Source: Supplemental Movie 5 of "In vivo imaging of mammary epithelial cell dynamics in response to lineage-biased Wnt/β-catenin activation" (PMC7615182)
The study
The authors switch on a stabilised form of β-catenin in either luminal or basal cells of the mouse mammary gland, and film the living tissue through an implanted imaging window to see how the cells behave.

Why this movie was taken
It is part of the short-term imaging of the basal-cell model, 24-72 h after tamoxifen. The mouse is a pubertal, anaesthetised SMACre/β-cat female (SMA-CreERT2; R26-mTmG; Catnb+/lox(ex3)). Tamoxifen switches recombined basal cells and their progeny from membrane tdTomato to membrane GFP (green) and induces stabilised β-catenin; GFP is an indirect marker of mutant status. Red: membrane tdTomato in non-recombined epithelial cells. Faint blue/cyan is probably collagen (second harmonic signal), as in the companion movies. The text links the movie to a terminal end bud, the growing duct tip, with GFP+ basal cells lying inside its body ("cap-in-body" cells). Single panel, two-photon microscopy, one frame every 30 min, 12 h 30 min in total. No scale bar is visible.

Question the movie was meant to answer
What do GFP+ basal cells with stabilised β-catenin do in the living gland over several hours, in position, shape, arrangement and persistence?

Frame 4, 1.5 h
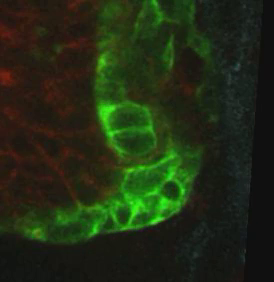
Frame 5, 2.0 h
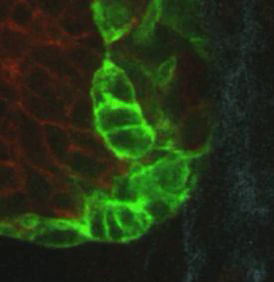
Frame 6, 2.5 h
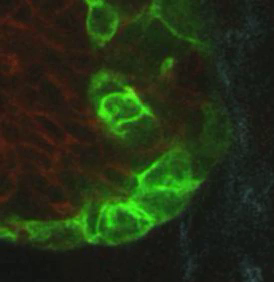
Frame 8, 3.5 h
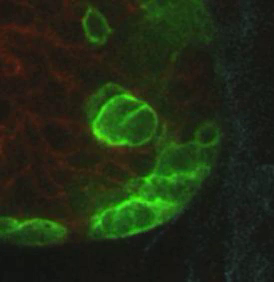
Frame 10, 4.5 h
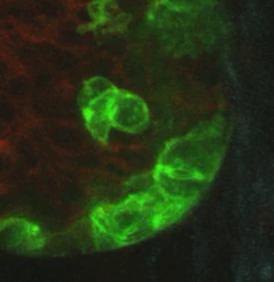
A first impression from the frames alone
The inner cluster may turn as a unit by roughly a quarter turn, not just change shape. Seen: the straight border in the pair is nearly parallel to the bud's lower margin at 1.5-2.0 h, oblique at 3.0-3.5 h, and a similar border is steep at 6.0 h. If neighbours are matched from frame to frame, the cell nearest the cap layer moves to the flank side, the next cell moves away from the flank and then beneath, and the third cell follows, all in the same sense. The bright wedge also shifts from the side to the underside between 4.5 and 6.0 h. The notes treated these as separate tilts and a change of pair membership; one rotation would explain both. Known from other work: small mammary epithelial groups in 3D culture can rotate coherently, driven by actin and cell-cell adhesion. Inference: a cluster freed from the cap layer might do the same in vivo. Against it: cell identities are not certain, the 6.5 h view does not continue the trend cleanly, a shift in depth could mimic rotation, and tilted frame borders in early frames suggest that registration was applied.

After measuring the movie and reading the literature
Inner cell cluster may tilt once
In one cluster in one movie, a small file of green cells inside a growing mouse milk-duct tip looks as if it tipped by about 30 to 40 degrees within about an hour as it left the outer layer and rounded up; a change of imaging depth could give the same picture, and continued spinning is not shown.

The decisive tests, 3D tracks and a wild-type basal time-lapse, cannot be run on these files, and the cell-identity test that could be run was not passed. Everything below concerns one cluster in one movie.

At 1.5-2.0 h a short file of GFP+ basal cells lies between the cap layer and other GFP+ cells. By 3.0 h it is a compact body, isolated in the section. The first reader proposed a quarter turn as a unit up to 6.0 h.

The early part is visible in the image plane. The straight wall lies at 7-9° at 1.5-2.0 h and at 36-51° at 3.0-3.5 h; the file axis turns 31-34° in the same sense and shortens from 58 to 49-50 px (hand landmarks). A ridge detector partly agrees: 6°, 39° (runner-up) and 33° at 1.5, 3.0 and 3.5 h, with a miss at 2.0 h. Rotational matching gives +20° to +50° in 5 of 5 early pairs, all above their mirrored controls. The bud turns by 5° or less, so registration or a turning bud is unlikely.

Several measurements weaken this. None of the 5 early matches exceeds the 95th percentile of unrelated cap-layer patches (0.76), so identity is not shown. The nearest tdTomato ring gives 0° from 2.0 h but +20° from 1.5 h. The red body correlates least in this window (0.66-0.68 against 0.77-0.86 later), one poor section at 2.5 h separates the states, and the z range was chosen from 2 µm stacks. A different cut through a reshaping body therefore remains a serious rival.

The later part is mixed and does not establish rotation. Three steps from 4.5 to 6.0 h each give +12° and beat their mirrors, which speaks against a turn that simply stopped. But direct matches from 3.0, 3.5 and 2.0 to 6.0 h do not beat mirrors, those from 4.0 and 4.5 h give an inconsistent +120 and +100, and the steps at 7.5-8.5 h are negative. The net wall change is 42-56°, not a quarter turn.

My reading (inference, about 45%) is one tipping of the file as it rounds up. Its cause, and any role of β-catenin, are untested. The paper reports rearrangement into circular clusters and shows this one in Fig. 2F without a turn. The nearest opened paper reports persistent rotation in mammary organoids; end-bud cells are known to be motile in vivo. 0 of 4 other movies opened can test it. The original z-stack at 2.0-3.0 h would decide.

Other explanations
1) Section or depth change through a reshaping 3D cluster (about 35%). For: the movie is a chosen z range from 2 µm steps; the body correlates least at 1.5-3.0 h; overlapping arcs at 4.0-5.0 h; unrelated cells match nearly as well. Against: wall and file axis turn together and 5 of 5 early matches beat mirrors. Test not possible here: the z-stack.
2) Continuing coherent rotation to 6.0 h, as first proposed, or active spinning (about 12%). For: 3 of 3 steps from 4.5 to 6.0 h give +12° and beat mirrors. Against: direct 7→13, 8→13 and 5→13 matches do not beat mirrors; 9→13 and 10→13 give inconsistent +120 and +100; step 3.5→4.0 h is -18° and steps at 7.5-8.5 h are -42° and -24°.
3) Intercalation or cell exchange without a turn (about 6% as the sole cause; likely contributes after 3.5 h). For: wall number and curvature change. Against: a similar straight-walled capsule at 1.5, 2.0, 3.0 and 3.5 h.
4) Registration or whole-bud turning (about 2%). For: StackReg Rigid Body was used; red ring +20° for 2 of 5 early pairs. Against: bud residual 5° or less, canvas tilt 4° or less in frames 2-4.

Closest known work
PMC7615182 (source, opened): same movie; reports rearrangement into a circular cluster; the passages read report no turn.
PMC10903482 (opened, passages), the nearest opened paper: persistent rotational motion in alveoli of human mammary organoids, citing coherent angular motion of small breast epithelial groups. Same: mammary epithelial groups turning. Differs: in vitro, persistent, many cells, alveoli.
What is left as new: only a possible single tilt of one mutant basal file in vivo.
PMC8217050 (opened, passages): end-bud cells are highly motile in vivo while duct cells are static. Differs: single-cell tracks, no cluster turning in the passages read.
PMC3277511 (Tanner 2012; tried, not in the open collection) and PMC3538193 (Wang 2013; not opened): known only from the reference list in a check.

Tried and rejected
Otsu outlines merged with the cap layer or were clipped, so their shape angles were discarded. Summed consecutive best angles give 84° from 2.0 to 6.0 h, close to the claimed quarter turn, but the sum was not accepted because the direct 5→13 match (+80) only equals its mirror (0.44). The red ring at long lags matched poorly (0.36-0.46) with unstable angles. The 4.5 h vertical border was not taken as the same wall. The bright wedge shift at 4.5-6.0 h is visible but coincides with changing overlap, so it is not a clean rotation marker. A lead on hair-placode cell flows gave no support in the search.

